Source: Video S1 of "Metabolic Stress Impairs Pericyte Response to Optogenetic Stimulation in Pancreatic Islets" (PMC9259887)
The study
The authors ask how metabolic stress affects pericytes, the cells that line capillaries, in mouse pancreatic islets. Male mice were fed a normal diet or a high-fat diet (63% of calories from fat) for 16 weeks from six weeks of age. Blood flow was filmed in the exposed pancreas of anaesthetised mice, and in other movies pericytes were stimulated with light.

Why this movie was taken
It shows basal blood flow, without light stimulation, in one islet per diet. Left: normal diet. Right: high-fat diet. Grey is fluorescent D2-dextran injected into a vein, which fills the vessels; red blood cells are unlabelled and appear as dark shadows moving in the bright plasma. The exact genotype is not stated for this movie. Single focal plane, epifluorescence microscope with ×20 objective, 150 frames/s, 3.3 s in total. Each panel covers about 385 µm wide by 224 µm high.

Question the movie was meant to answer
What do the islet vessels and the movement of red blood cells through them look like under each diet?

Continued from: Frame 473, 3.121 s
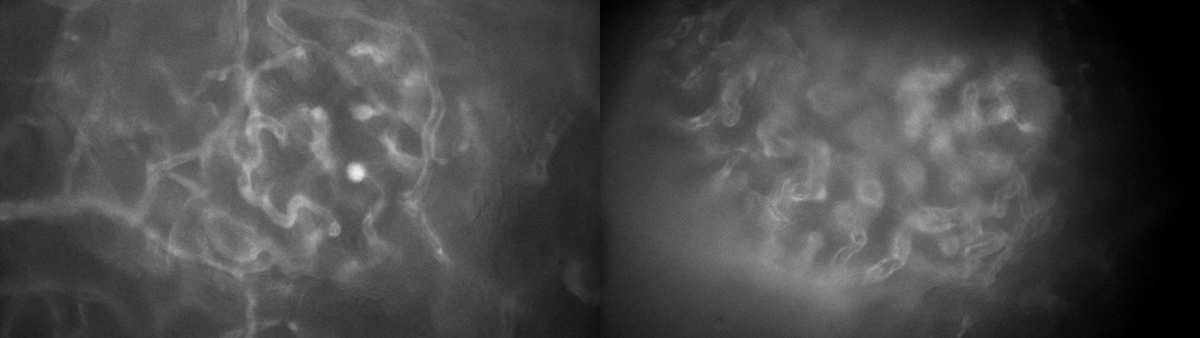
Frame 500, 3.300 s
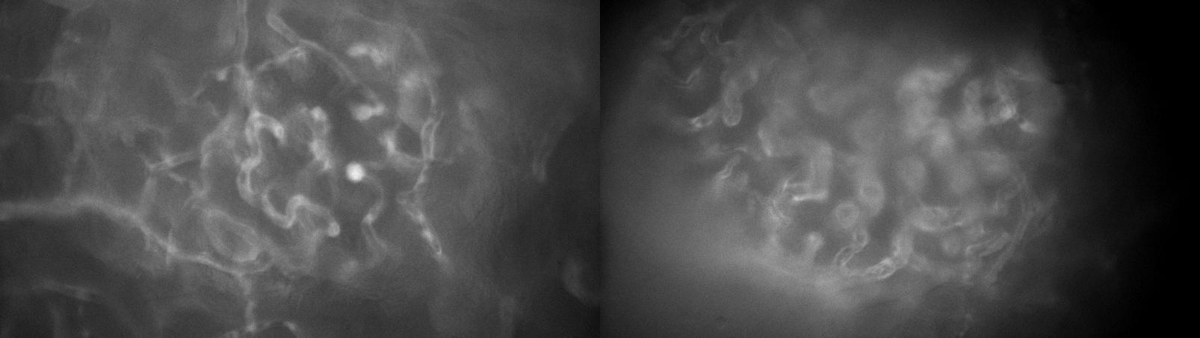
Both islets end the recording still perfused, with plasma and red cells changing places inside stable vessel courses. In the normal-diet islet, plasma fills much of the winding central capillary's arch and descending limb by 3.30 s, so the cells that had returned at 3.12 s have largely passed. The far-margin vessel's upper stretch and the near-margin fork become fainter meanwhile, consistent with uneven cell delivery. Outside the islet, a small exocrine vessel flashes at 3.21 s and is faint by 3.27 s, probably as a brief plasma gap passes.

In the high-fat islet, the lower marginal loop changes from short compartments to a longer dark core between plasma edges, and a neighbouring deep profile keeps a clear plasma ring around a dark centre. The haze reaches a fourth dip at 3.17 s and is recovering at the end, so part of that clarity is movement through focus. Dark cells still creep into the tapered branch.

Over 3.3 s, neither islet shows sustained constriction. Flow failed only locally: for about a tenth of a second in part of the normal-diet central capillary near 0.3 s, and as near-stagnant cells in the high-fat tapered branch. Sampled high-fat vessels look wider and carry slower cells, about 0.3 to 0.45 mm/s in most sharp loops against 0.3 to 1.3 mm/s in most normal-diet vessels, but one islet per diet leaves a diet effect unproven.

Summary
An islet's endocrine cells sense glucose from blood in a dense capillary bed and release insulin into it. Pericytes can adjust capillary calibre, so they help set this supply. Without light stimulation, both islets stay perfused for 3.3 s, as unlabelled red cells displace dextran-filled plasma along vessels that keep their courses.

In the normal-diet islet, blood runs down the winding central capillary at about 1.3 mm/s. Speeds in several of its vessels rise and fall about 2.5 times per second, probably with a systemic pulse. Near 0.3 s the lower part of that capillary almost stops for about a tenth of a second (0.28 to 0.36 s) while a dark body sits at the corner upstream, then flow resumes behind a plasma column by 0.48 s. The far-margin vessel alternates between packed and plasma-separated cells.

In the high-fat islet, marginal loops show plasma edges around dark cores, and one repeatedly shows ladders of dark compartments (0.79, 1.29 and 1.73 s) moving at about 0.35 mm/s. One tapered branch is nearly stagnant: a cell creeps through it until about 0.9 s, plasma alone fills it for about a second, and slow cells return from 1.9 s. Haze and sharpness shift every 0.83 s, probably with breathing. Neither islet shows sustained constriction, although slow pericyte responses could be missed.

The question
The movie answers this well for these two islets. The normal-diet islet has narrow, winding capillaries joined to larger border vessels; most sampled segments flow at 0.3 to 1.3 mm/s, with moving cells spanning about 3 to 6 µm across the vessel (0.000 and 1.422 s). The high-fat islet has a broader field of loops that look wider, about 6 to 9 µm in the sharpest segments, with cells mostly at 0.3 to 0.45 mm/s (0.688 and 3.300 s). Wider vessels with slower cells fit together if each carries similar flow. Other work has reported islet vessels dilating as beta-cell mass expands (cited in PMC5019443). Defocus exaggerates width, only clear vessels were sampled, and one islet per diet cannot establish a diet effect.

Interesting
1. Part of the normal-diet central capillary nearly stalled near 0.3 s while blood upstream kept moving. A leukocyte or red-cell clump redirecting flow at the junction would fit the timing. I am confident of the stall, less of its cause. Labelled leukocytes would test it.

2. The tapered high-fat branch carries cells at about 0.02 to 0.04 mm/s, roughly a tenth of the adjoining ring's speed. It could be a vessel with little pressure difference along it, or one narrowed or blocked beyond view. I am confident it is slow, unsure why. A pericyte marker and deeper imaging would separate these.

3. Haze persists outside the high-fat islet. It could be leaked dextran, or blur from deeper vessels or a thicker islet. Its dips of about 13% recur with movement and fully recover, so they are not leakage, but its source stays unresolved. Optical sectioning from before dextran injection, in several mice per diet, would test for leakage.

